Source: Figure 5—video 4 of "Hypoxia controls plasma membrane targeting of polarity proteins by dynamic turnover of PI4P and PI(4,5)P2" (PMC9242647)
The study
The authors image living Drosophila ovarian follicle cells, and cultured human cells, to ask how low oxygen and ATP inhibition affect the plasma membrane lipids PI4P and PIP2 and proteins that bind the membrane by charge. One such protein is the polarity protein Lgl. They also knock down enzymes that make PI4P and the proteins that place these enzymes.

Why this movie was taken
It tests Rbo, the fly EFR3 homologue, which in other species helps bring the PI4-kinase PI4KIIIα to the plasma membrane. A dissected ovary in a gas chamber is exposed to 0.5% oxygen, then to normal air. The follicle epithelium is mosaic: rbo-RNAi cells are marked by RFP (magenta); unmarked cells are wild type. Green is Lgl::GFP. Left panel: both channels; right panel: Lgl::GFP alone, same field. Confocal imaging. The printed clock, read as hr:min:sec, runs from 00:00:00 to 00:50:50; its text is white in the first frame and blue in the last (meaning not stated). No scale bar is visible.

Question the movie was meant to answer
Where is Lgl::GFP over time as oxygen is lowered and restored, and do rbo-RNAi cells differ from wild-type neighbours?

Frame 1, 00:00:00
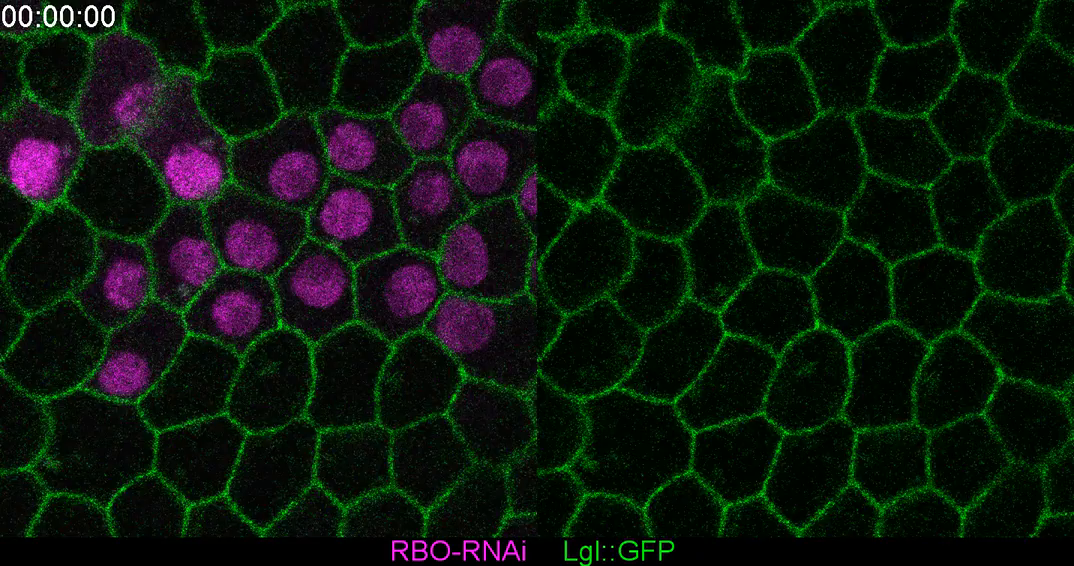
Follicle cells form the single-layered epithelium around the fly egg chamber, and here they hold Lgl on their lateral membranes, as expected of well-oxygenated tissue. Lgl::GFP outlines nearly every cell, with little signal in cytoplasm or nuclei. From other work, Lgl binds the membrane through a positively charged polybasic stretch attracted to the negatively charged lipids PI4P and PIP2, while apical aPKC phosphorylates that stretch, cancels its charge and confines Lgl to basolateral membrane. Making these lipids takes ATP, so low oxygen could weaken Lgl's hold by starving the lipid kinases.

The mosaic asks whether that hold depends on Rbo, the likely anchor for PI4KIIIα. The rbo-RNAi cells, identified by mostly nuclear RFP, sit in a clone among unmarked wild-type cells, so both genotypes will experience the same gas. Borders between two RNAi cells are the cleanest test, because a mixed border also carries the wild-type neighbour's Lgl.

At this starting point, those RNAi–RNAi borders still carry continuous Lgl, perhaps slightly fainter than wild-type borders. Knockdown has therefore not abolished Lgl's membrane binding; residual Rbo, other PI4P sources or PIP2 could sustain it. The blurred border between two marked cells probably reflects a membrane tilted through the optical section.

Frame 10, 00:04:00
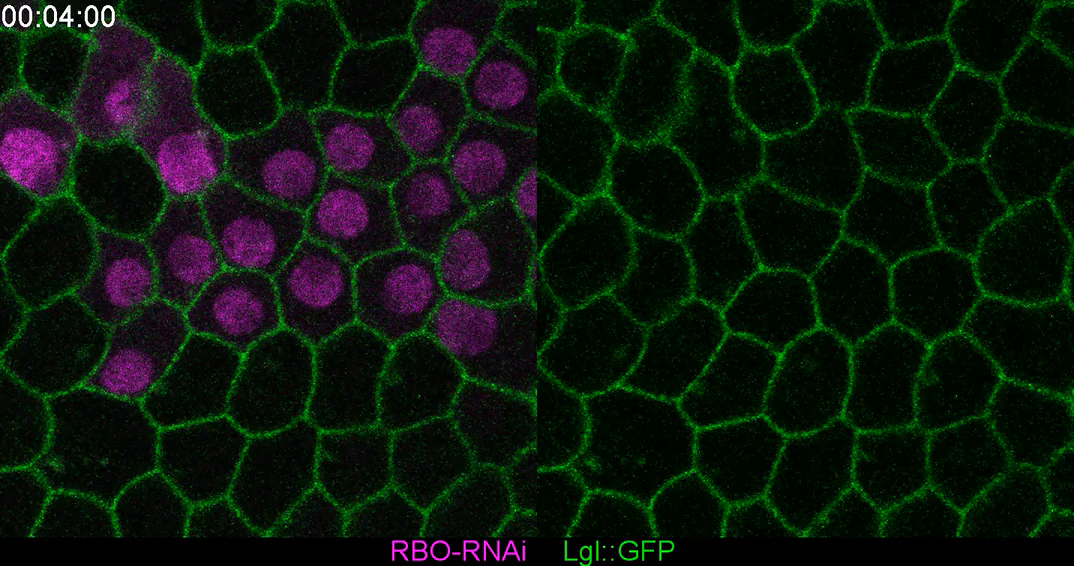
Follicle cells of both genotypes still hold Lgl in continuous lateral outlines after four minutes, but the outlines have dimmed by about an eighth, equally in wild-type and rbo-RNAi cells. No rise in cytoplasmic Lgl::GFP accompanies this yet, so it may be the first slight release or only a small focus change. In other work Lgl exchanges quickly between cortex and cytosol, so an outline that persists probably reflects continual rebinding to a membrane that is still charged. On that reading, the cells still make nearly enough ATP to replace the PI4P and PIP2 they consume. When the gas was switched isn't shown.

The rbo-RNAi cells have not separated from their neighbours: borders between two marked cells remain continuous, and any faintness there is no more obvious than at the start. Whatever lipid supply survives knockdown is enough for now.

Nuclear RFP falls by about a tenth while the cytoplasm around the nuclei brightens slightly, so RFP is probably beginning to leave the nuclei rather than simply bleaching. If nuclear import is slowing, hypoxia may already be biting.

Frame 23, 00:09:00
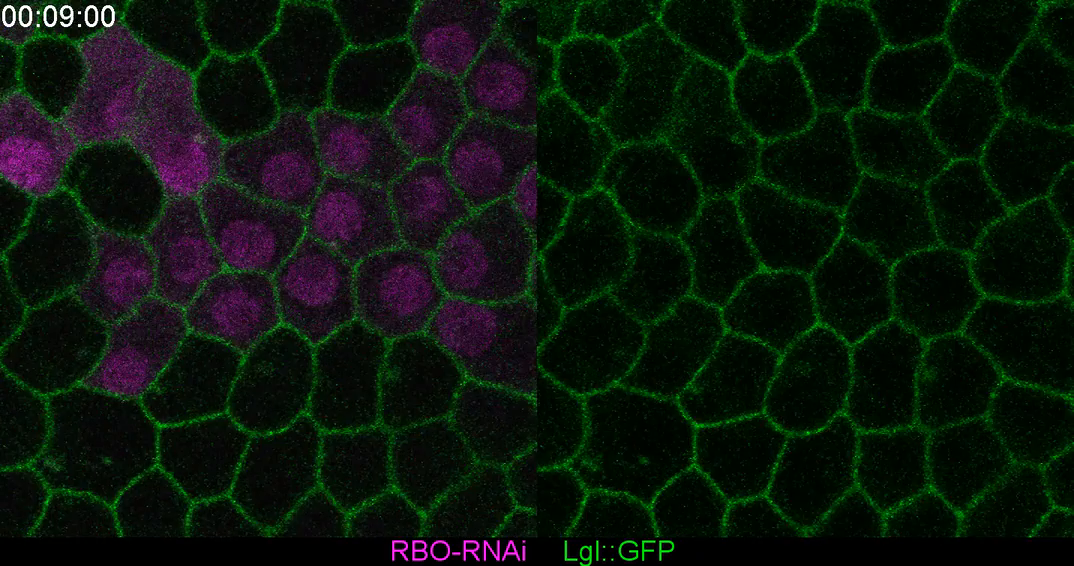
Follicle cells of both genotypes are now losing their grip on Lgl, and the rbo-RNAi cells are at most slightly ahead. By nine minutes borders between marked cells keep a little over 60% of their starting Lgl::GFP and wild-type borders about 70%, while Lgl in the cytoplasm rises by similar small amounts in both. The clearest loss is in the large, strongly marked pair whose shared border was blurred: less than half of the signal remains on their borders and a weak haze fills the cells, though the tilt or focus of that membrane may exaggerate it. A loss shared by both genotypes fits falling ATP starving PI4P and PIP2 synthesis everywhere. A small lead in the clone, if real, fits cells short of Rbo having less membrane charge to spare.

RFP has lost more than a third of its nuclear signal while the surrounding cytoplasm brightens, which bleaching cannot explain. Nuclear import needs energy through the Ran system, so RFP may be leaking out faster than weakened cells can reimport it; that would independently suggest hypoxia has begun to bite.

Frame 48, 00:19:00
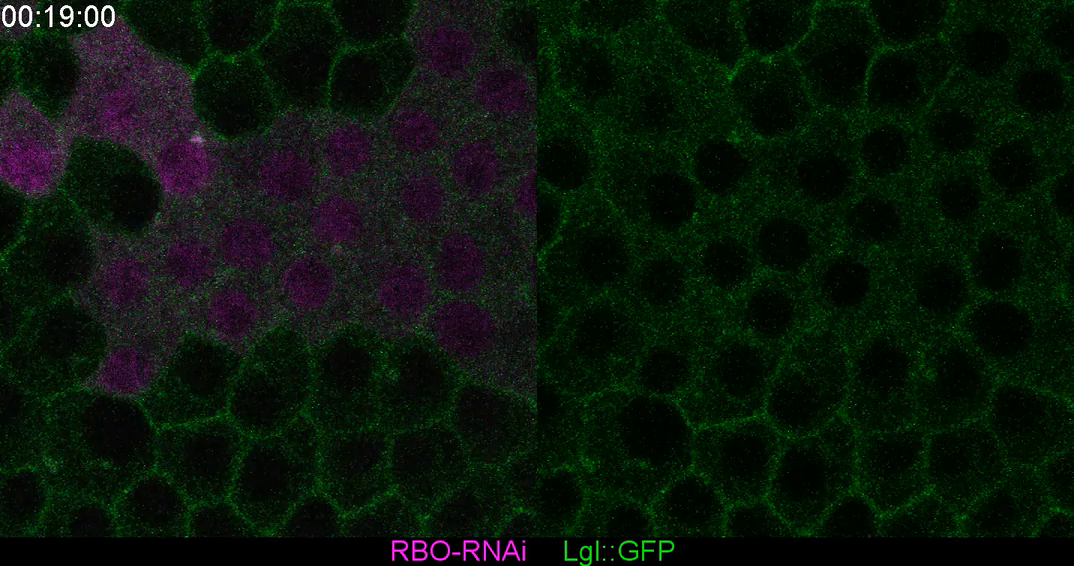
The rbo-RNAi cells lose Lgl from their membranes several minutes before their wild-type neighbours, turning the slight lead at nine minutes into a clear one. Borders between marked cells are half gone by about 10 minutes, mostly broken by 14 and nearly gone by 16, while Lgl::GFP fills their cytoplasm. Wild-type outlines also fade throughout but reach half only at about 13 to 14 minutes; they can still be traced at 16, and by 19 keep about a quarter of their signal, with many borders persisting as their cytoplasm fills too.

Because both genotypes share the same gas, the lag points to a difference within the cells. Probably both lose PI4P and PIP2 as ATP falls, but cells short of Rbo place less PI4KIIIα at the membrane and sooner drop below the charge Lgl needs. The lipids themselves aren't visible here.

Cytoplasmic gain with almost unchanged total signal argues for release rather than destruction of Lgl, and the dark nuclei suggest intact fusion protein, since free GFP would enter them. The evenly spaced nuclei suggest the cells remain in place despite their vanished outlines.

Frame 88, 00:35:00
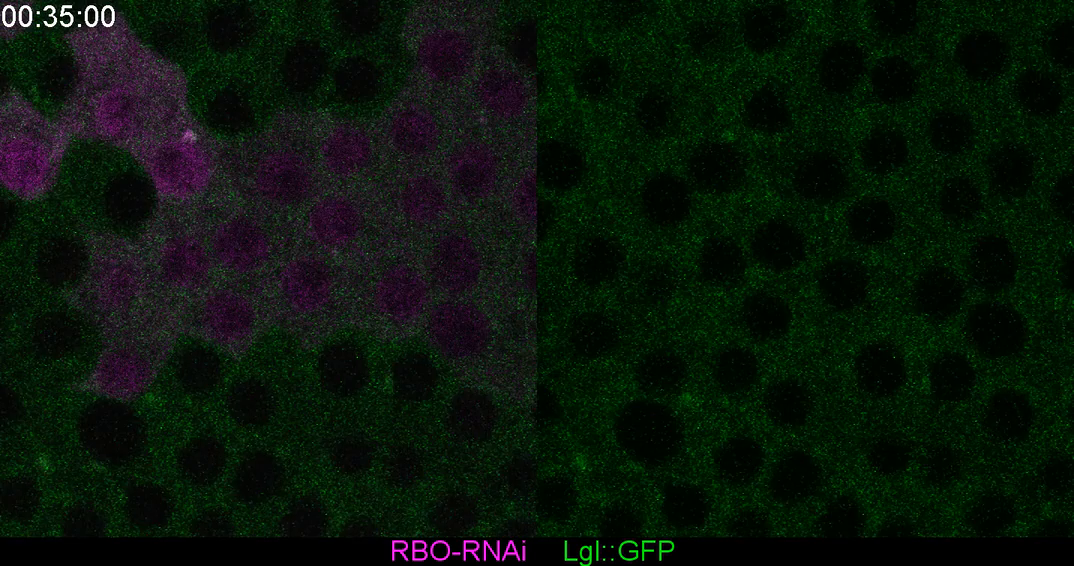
Wild-type follicle cells now lose Lgl from their membranes too, so Rbo sets how long the tissue holds out, not whether it gives way. Their outlines are faint and broken by 22 minutes, reduced to scraps by 24 and essentially gone by 27. The lag behind the rbo-RNAi cells widens as the loss completes, from three to four minutes at half-loss to five or six by the time nine-tenths has gone. From 27 to 35 minutes both genotypes sit at the same plateau, with Lgl::GFP spread through cytoplasm and excluded from nuclei. Probably even a full PI4KIIIα supply cannot maintain PI4P and PIP2 once ATP is low enough. Release through aPKC phosphorylation is less likely: in earlier work, Lgl that aPKC cannot phosphorylate also left the membrane in hypoxia.

The cells have not burst. Cytoplasmic RFP still stops sharply at the clone's edge, so the plasma membrane remains a barrier despite losing its Lgl. No border recovers by 35 minutes, so nothing yet suggests that oxygen has returned.

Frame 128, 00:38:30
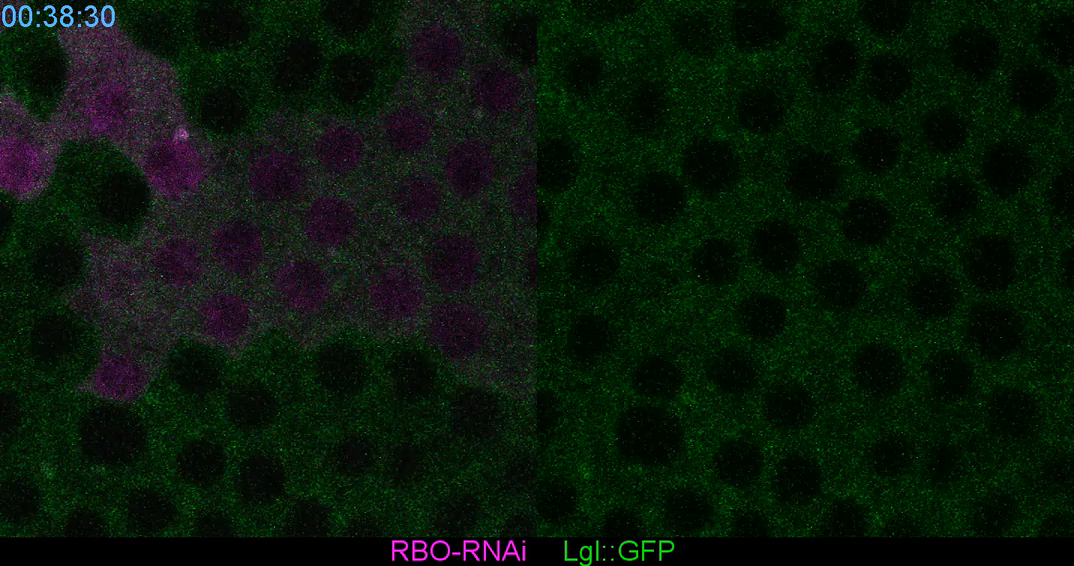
Follicle cells of both genotypes remain in the released state. Lgl::GFP still fills the cytoplasm and is excluded from nuclei, and no continuous border has re-formed in wild-type or rbo-RNAi cells. The printed clock turns blue between 35:00 and 36:00 and begins advancing in ten-second instead of one-minute steps, which probably marks the return to air, though its meaning isn't stated and the gas itself can't be seen.

If air is back, two and a half to three and a half minutes pass without visible rebinding. Such a lag would fit the chain of steps needed first: oxygen must reach the tissue, mitochondria must rebuild ATP, and kinases must convert PI to PI4P and then PIP2 until the membrane is charged enough to hold Lgl. RFP hasn't regained its nuclear contrast either, so nuclear import gives no sign of restored energy.

The cytoplasmic Lgl pool persists and RFP still stops sharply at the clone's edge, so the cells probably keep both the protein and the intact membrane that recovery would need. One marked cell at the clone's edge has lost its distinct nucleus in both RFP and Lgl::GFP, probably because it moved out of the optical section. Whether wild-type cells recover first remains open.

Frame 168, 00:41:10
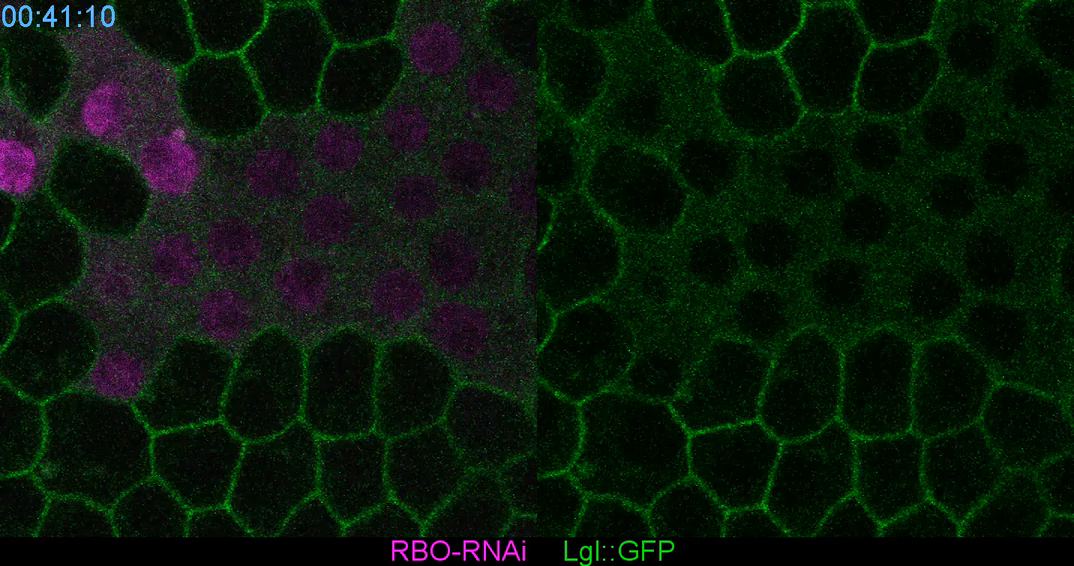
Wild-type follicle cells recapture Lgl while rbo-RNAi cells do not, answering which recovers first. Lgl::GFP reappears on a few wild-type borders by about 39:00–39:20, outlines most wild-type cells by 40:20, and by 41:10 those outlines are bright, with more than half of the lost signal regained. Their cytoplasm darkens as the borders fill, so the released pool is probably rebinding; new synthesis would not empty the cytoplasm. Reaching this point takes about two minutes, much faster than the loss, and supports the blue clock as the switch to air.

Borders between marked cells remain absent and their cytoplasm stays filled. Wild-type cells facing the clone regain a thinner rim, probably because only their side of the border contributes.

The most strongly marked rbo-RNAi cells begin to regain nuclear RFP from about 40:00, clearly so by 40:40–41:10. If that reports renewed import, these cells have energy again yet do not hold Lgl, suggesting slow PI4P and PIP2 resynthesis without enough Rbo-anchored PI4KIIIα, though the lipids remain unseen. Whether they recover later is open.

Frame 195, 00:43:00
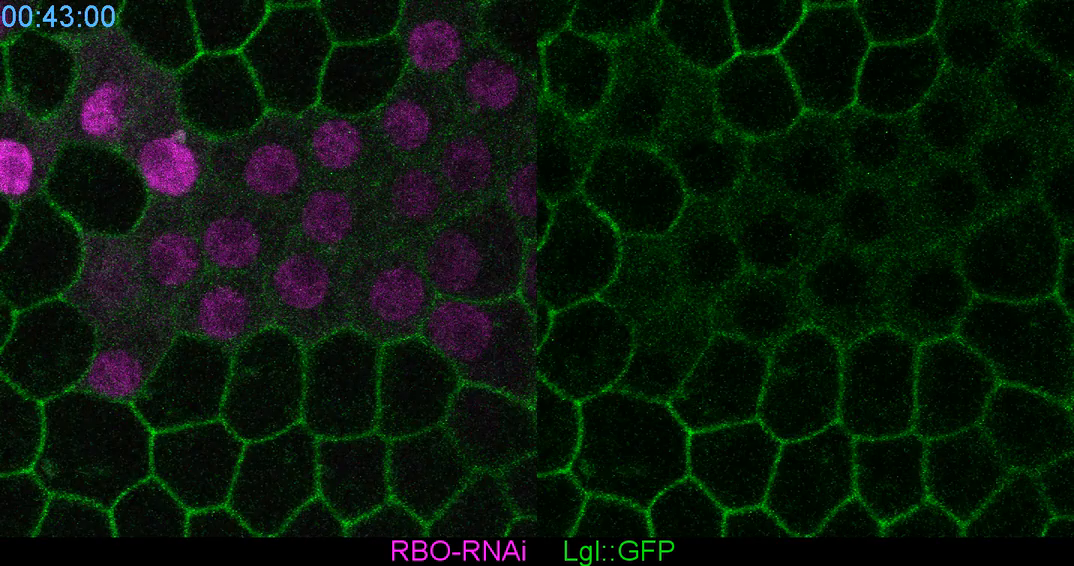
The rbo-RNAi cells are starting to recapture Lgl, so knockdown delays its return rather than blocking it. The first are two marked cells near the clone's lower margin: a faint shared border appears by about 42:00 and is continuous by 43:00, as the cytoplasm of the upper one darkens. That is about three minutes behind the first wild-type borders, which meanwhile keep strengthening. Most other marked cells still hold Lgl in the cytoplasm, with only faint, grainy bands between some of them by 43:00. The earliest cells may have weaker knockdown or more residual PI4KIIIα at the membrane; RFP brightness alone doesn't settle this.

RFP now reconcentrates in nuclei across most of the clone while its cytoplasmic level falls, even where borders are absent. This redistribution probably reflects renewed import and strengthens the case that energy has returned, leaving slow rebuilding of PI4P and PIP2 as the likely bottleneck. The two cells that regain Lgl first are not among the first to regain nuclear RFP, so the two recoveries are not simply locked together.

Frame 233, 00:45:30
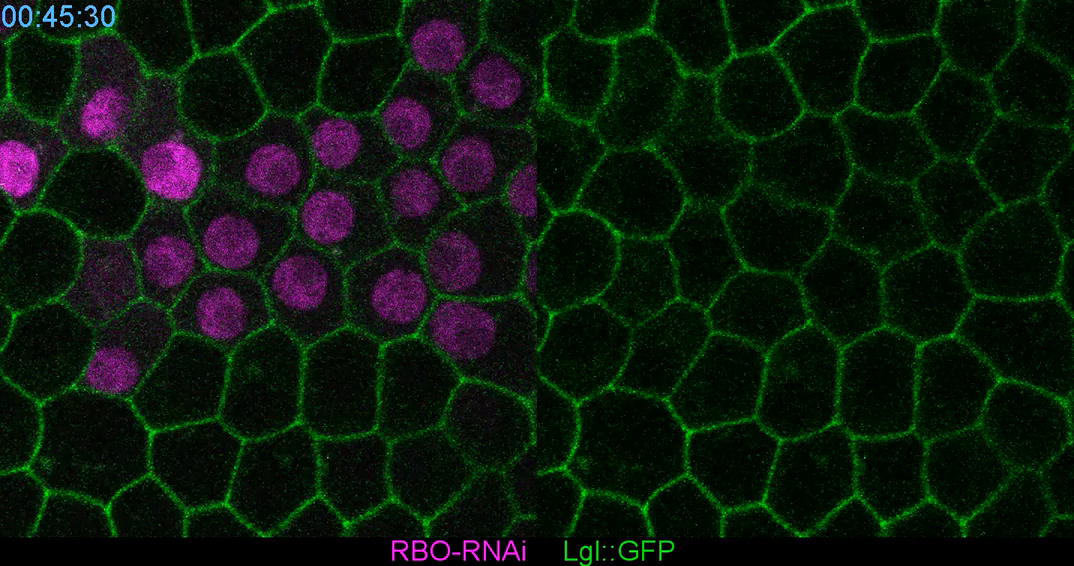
Nearly all the rbo-RNAi cells now recapture Lgl, and the clone recovers about three and a half to four minutes behind wild-type tissue. Borders between marked cells are faint and grainy at 43:50, link into outlines near the lower margin by 44:10–44:40, and are mostly continuous through the clone by 45:30, though still only about 60% as bright as wild-type borders. Their cytoplasm darkens as the borders fill, again pointing to rebinding of the stored pool.

Once it starts, most of this return takes about three minutes, much as in wild type. Knockdown therefore mainly lengthens the wait, as if Lgl binds readily once membrane charge passes a threshold that cells short of Rbo reach late. Residual Rbo or other sources of PI4P could get them there; the lipids remain unseen.

Recovery is uneven: interior borders are still thinner than wild-type ones, and the strongly marked cells at the clone's upper edge keep some cytoplasmic Lgl, although some regained nuclear RFP early. Renewed import thus does not predict Lgl's return, consistent with lipid supply rather than energy alone setting the pace.

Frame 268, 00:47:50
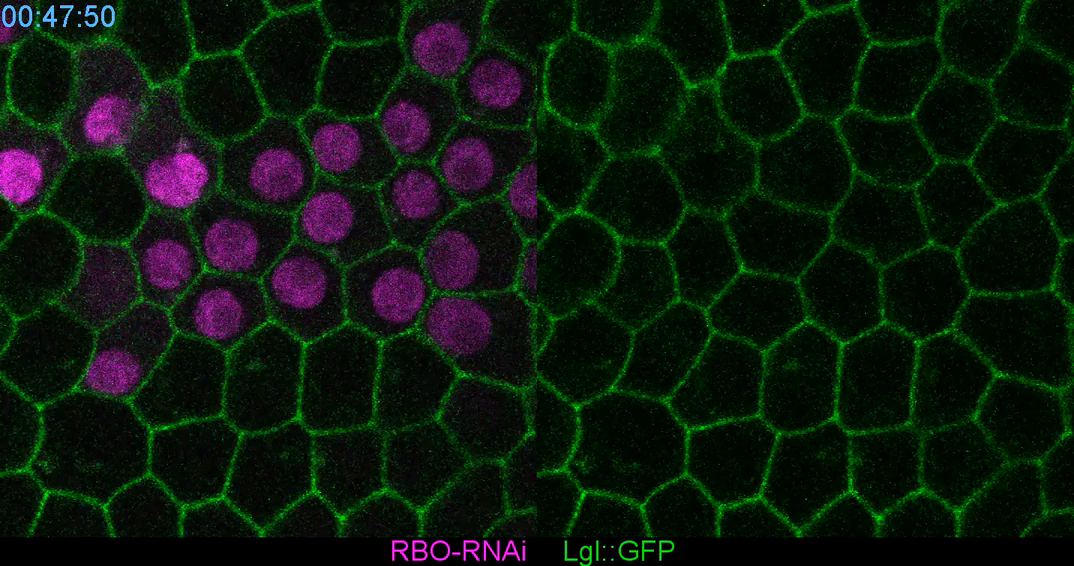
The rbo-RNAi cells are now consolidating Lgl on their membranes, while wild-type neighbours have nearly levelled off. Over these two minutes the wild-type outlines gain little, but the remaining grainy borders within the clone fill in. The border between the strongly marked upper-edge cell and its marked neighbour firms up from about 46:20 and is continuous by 47:50. Change is slower than in the preceding two minutes, as expected if most of the released pool has already rebound.

One strongly marked cell at the upper edge keeps a cytoplasmic Lgl haze and a broad, soft border. A tilted membrane could account for part of this, so it is only weak evidence of incomplete recovery.

Interior clone borders carry only about 70% of the Lgl::GFP on wild-type borders, a wider gap than at the start, when they carried a little over 90%. Rbo-dependent PI4KIIIα delivery therefore probably matters most when PI4P and PIP2 must be rebuilt: with oxygen available, the reduced supply restores complete outlines but has not yet restored the full amount of Lgl. Their cytoplasm is now about as dark as that of wild-type cells, so the missing share is not obvious there, and a small focus difference across the clone could contribute.

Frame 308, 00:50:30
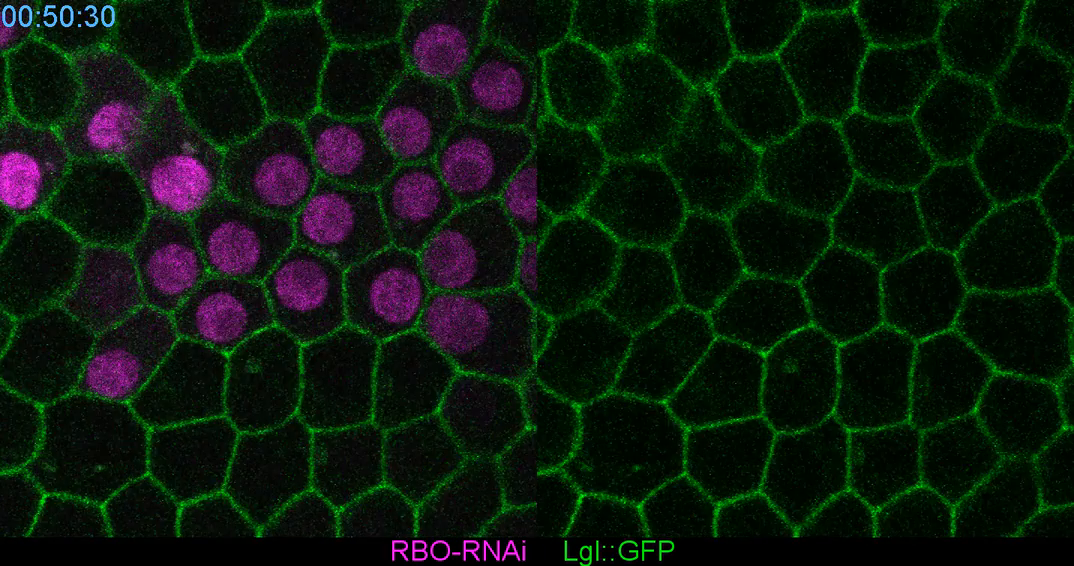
Follicle cells of both genotypes have settled into a near-steady state with Lgl back on their lateral membranes. Over nearly three minutes, wild-type outlines and borders between rbo-RNAi cells stay continuous, interiors stay dark and RFP stays concentrated in nuclei. The released pool has probably almost all rebound, yet the clone's borders no longer brighten and stay about a quarter fainter than wild-type ones. They began only slightly fainter, so cells short of Rbo may settle at a lower membrane charge after hypoxia, or may need longer than this to rebuild it.

The strongly marked pair at the upper edge shares a border that is narrower around 46:40 and broad and soft again by 48:30, without breaking. A blurred border between marked cells was already present before hypoxia, so a membrane tilting through the optical section now seems likelier than incomplete recovery there.

Across the cycle, rbo-RNAi cells lost Lgl earlier, regained it later and regained somewhat less of it. That fits Rbo supporting the pace of PI4P and PIP2 supply, but this is one clone and the lipids were not imaged.

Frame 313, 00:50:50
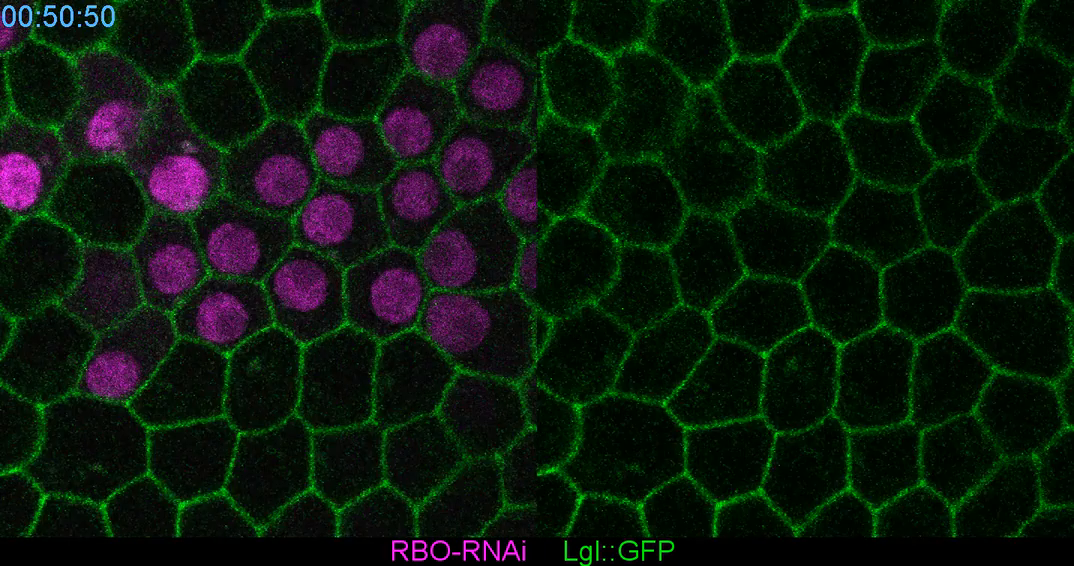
Follicle cells of both genotypes stay in the recovered steady state: over these last 20 seconds Lgl remains on the lateral membranes of wild-type and rbo-RNAi cells, interiors stay dark, and RFP stays in the nuclei. The upper-edge marked pair keeps its broad, soft border. Twenty seconds is too short to show slow drift, but nothing suggests a second release, so lipid supply is probably again keeping pace with turnover in both genotypes.

One limit remains on the mechanism. RFP hints at energy state only in marked cells, so the movie cannot show whether wild-type neighbours lost and regained ATP at the same times. A difference in PI4P and PIP2 supply is still the likelier reason for the clone's early loss and late return of Lgl, because many marked cells regained nuclear RFP before Lgl, but confirming it would need lipid and ATP sensors in both genotypes.

